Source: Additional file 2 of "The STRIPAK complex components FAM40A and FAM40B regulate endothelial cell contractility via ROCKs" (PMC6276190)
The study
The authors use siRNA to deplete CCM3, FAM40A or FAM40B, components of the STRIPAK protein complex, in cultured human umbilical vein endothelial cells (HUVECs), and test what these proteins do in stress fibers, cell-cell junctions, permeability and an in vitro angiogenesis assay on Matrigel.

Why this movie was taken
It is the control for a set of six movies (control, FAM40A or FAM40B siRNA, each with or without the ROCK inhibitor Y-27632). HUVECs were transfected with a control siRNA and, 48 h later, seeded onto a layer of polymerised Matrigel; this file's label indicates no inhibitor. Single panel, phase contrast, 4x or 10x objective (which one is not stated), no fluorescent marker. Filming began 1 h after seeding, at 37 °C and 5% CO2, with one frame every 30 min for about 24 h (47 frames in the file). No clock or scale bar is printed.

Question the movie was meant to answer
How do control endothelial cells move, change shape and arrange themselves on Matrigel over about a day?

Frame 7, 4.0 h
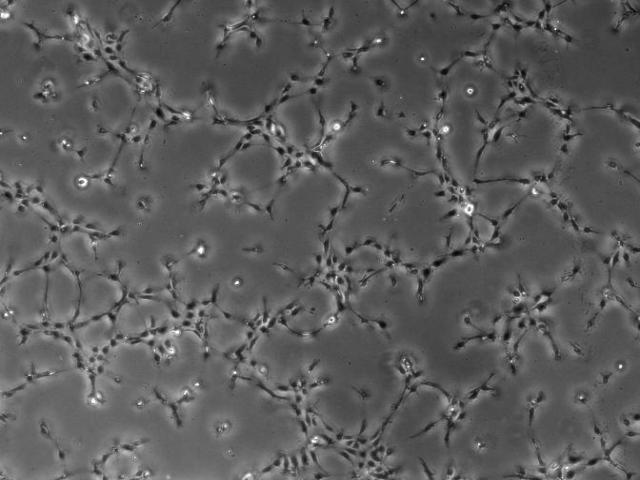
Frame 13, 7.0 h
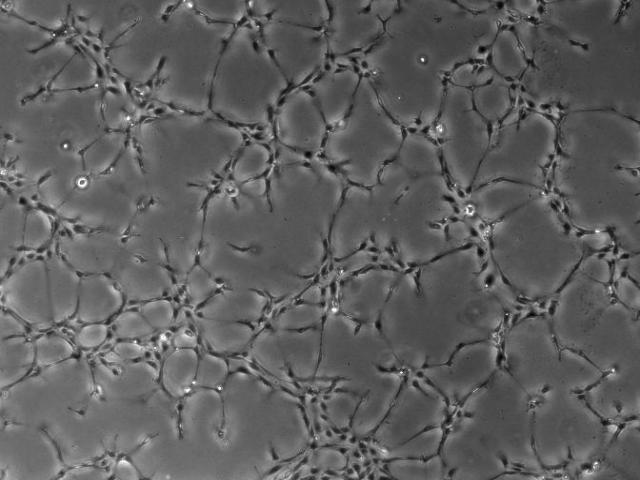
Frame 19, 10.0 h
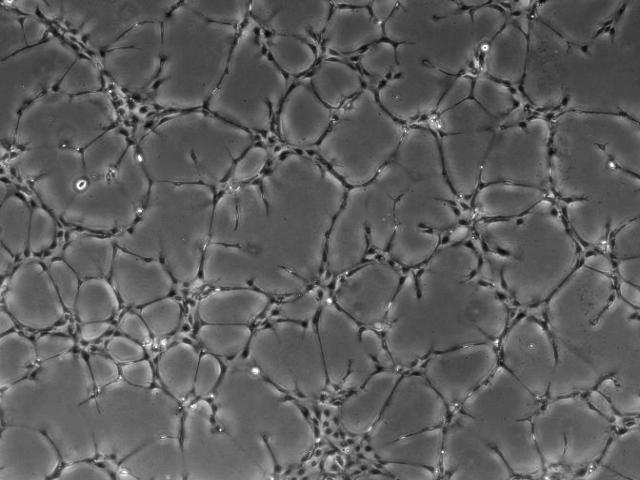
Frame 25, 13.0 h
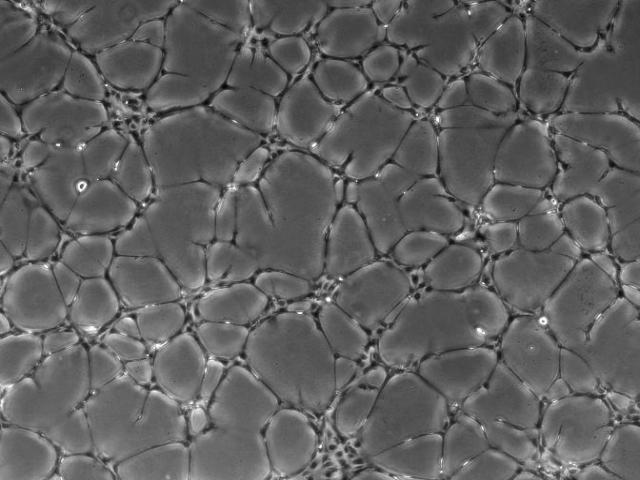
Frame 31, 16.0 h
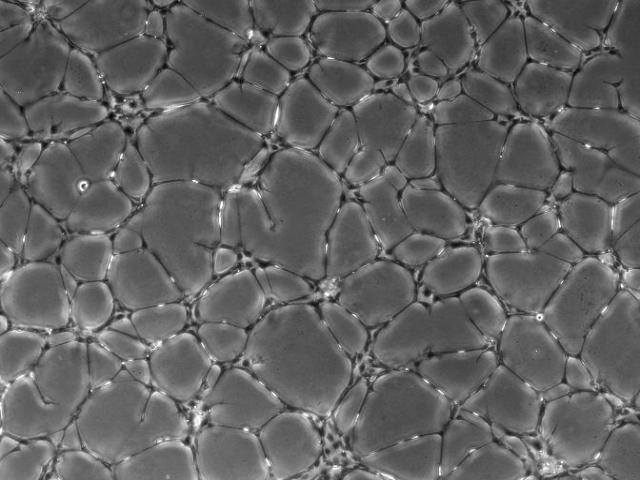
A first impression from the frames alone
A junction stays in place after its long-lived round cell collapses. Frames: the cell stays round and bright from about 2 h to 17 h. It barely moves while the surrounding network is rebuilt, yet fine strands attach to it. It is reduced to a small remnant by 17.5–18 h, but the strands still meet at nearly the same point. Inference: if the round cell body had been the load-bearing anchor, the junction should have shifted or the strands gone slack. The strands may instead be joined to each other, to a small adherent foot, or to aligned matrix beneath the cell. A round cell acting as a passive peg for 15 h is unusual, because most neighbours spread within 1–3 h.

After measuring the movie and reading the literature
Strand junction holds after its round cell shrivels
In a blood-vessel-cell network on gel, thin strands gathered at one round cell that stayed unspread for about 15 hours, and when that cell suddenly shrivelled the strands still met at the same spot, although the movie cannot show what was holding them.

The tests that would show what held this junction (a death marker, depth imaging, labelled actin or matrix, ablation) cannot be run on a phase-contrast movie. The one causal clue I could test, earlier strengthening of the neighbouring strand, came out against my first reading. What follows is one event in one control field.

Endothelial cells on Matrigel gather into a net. One cell near the left edge begins in a small clump, then stands as a bright round body that moves only a few pixels from 2 to 17 h. Strands from three directions reach it one after another. Between 17.0 and 17.5 h it turns into a flat granular remnant, almost gone by 19 h.

The observation is confirmed. The point where the three strands meet moved 0.99 px across the collapse, against 0.27-1.31 px in the preceding intervals. Imposed shifts of 2-4 px were recovered with up to about 1.3 px error, and drift is negligible. A jump of 2-3 px is excluded; a quick recoil that recovered within 30 min is not. Over later hours the strands do shift.

The interpretation cannot be settled. In 5 of 5 frames before collapse the meeting point lay 5.9-7.4 px from the body's centre, and the north strand passed outside it. But the other two strands pointed into the body. A continuous dark strand is seen beside the remnant in the first frame after collapse, yet with a fixed background it darkens at and after the collapse, not before. Strands already joined beside or under the body remain the best reading, at about even odds. Late flattening of the cell itself, or a neighbour taking over within 30 min, are real alternatives. Strands that were slack or balanced would also stay put, so a still junction does not reveal the load-bearer.

All five other movies were opened. None shows a clean repeat of the collapse. One, siFAM40B, shows strands arriving from two sides at an isolated round body and becoming continuous past it. How unusual long-lived round cells are was not established: the object counts include debris and suggest long-lived bright objects are common.

The source paper's text passages, Figs 2 and 7 and Additional file 1 do not mention this. The nearest paper, PMC13026904, already shows apoptotic HUVECs linking sprouts on Matrigel, which stay joined after the dead cell is displaced. What is left as new is a single, spontaneous, tracked example. It is worth a note, not a claim.

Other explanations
1. Late flattening, about 25-30%: the round cell, or part of it, spread into the dark process seen at frames 34-35. For: darkening coincides with disappearance rather than preceding it; the body elongates in frames 31-33. Against: a granular remnant stays distinct from the strand, shrinks and disperses.
2. The body did bear load and a neighbour replaced it within 30 min, about 15%. The darkening at frames 34-35 would fit a cell moving in; sampling cannot exclude it.
3. Slack or force-balanced strands needing no anchor, about 5-10% as the sole cause. Compatible with everything measured; it also means that a fixed junction cannot prove the reader's inference.
4. Drift, focus or codec artefact, under 3%: drift is tiny and the SW vertex and S cable matched within 1 px at 0.89-0.98 correlation.
Separate point: the bright object at the junction in frames 38-47 is probably an incoming cell, since N-strand features shift (3,6) and (4,6) px toward the junction at frames 35-37. Recovery of the same cell is not excluded.

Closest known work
Nearest, PMC13026904 (opened): apoptotic HUVECs added to HUVECs on Matrigel; one links two nascent sprouts by 40 min, the sprouts join after it is displaced, and it later shrinks and fragments. Same: a round endothelial cell sits where strands join, and the join outlasts it. Different here: the cell was not added, death is unproven, it stays about 15 h, and the junction was tracked across an abrupt collapse. That tracking, in one event, is all that is left as new.
PMC6834294 (opened): Matrigel patterns as contractile cell-matrix composite with plastic creep; no such event in passages read.
PMC6327038 (opened): cell-force matrix recruitment and network stabilisation; no such event in passages read.
PMC8038986 (opened): review of cell-death signalling in vessels; no such event in passages read.
Weihua 2005, cited in PMC13026904 as apoptotic cells initiating sprouting, was not opened.

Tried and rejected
Pre-collapse strengthening of the E strand: withdrawn. With a fixed background, the frame 32-33 change is within about 1.2 SD of ordinary steps in all six bins, and dark features pass along this strand at other times, e.g. -29 at frame 25 with no collapse. The SW 'foot' measure is also halo-affected.
Strict round-object tracker broke the known target into 5.5-h pieces: failed its positive control. A looser one recovered the target at 16 h, but 8 siControl objects and 2, 20, 29, 7 and 8 in the other five movies also lasted 12 h or more. Many are strand segments or node debris by eye, so rarity is not measured; the reader's 'unusual' is not established and the counts speak against it.
First census run gave no output. Propagated line fits wander before frame 24 and after 37.
Candidate repeats in siControl, siControl+Y, siFAM40A+Y, siFAM40B and siFAM40B+Y were clumped, moving or still bright.

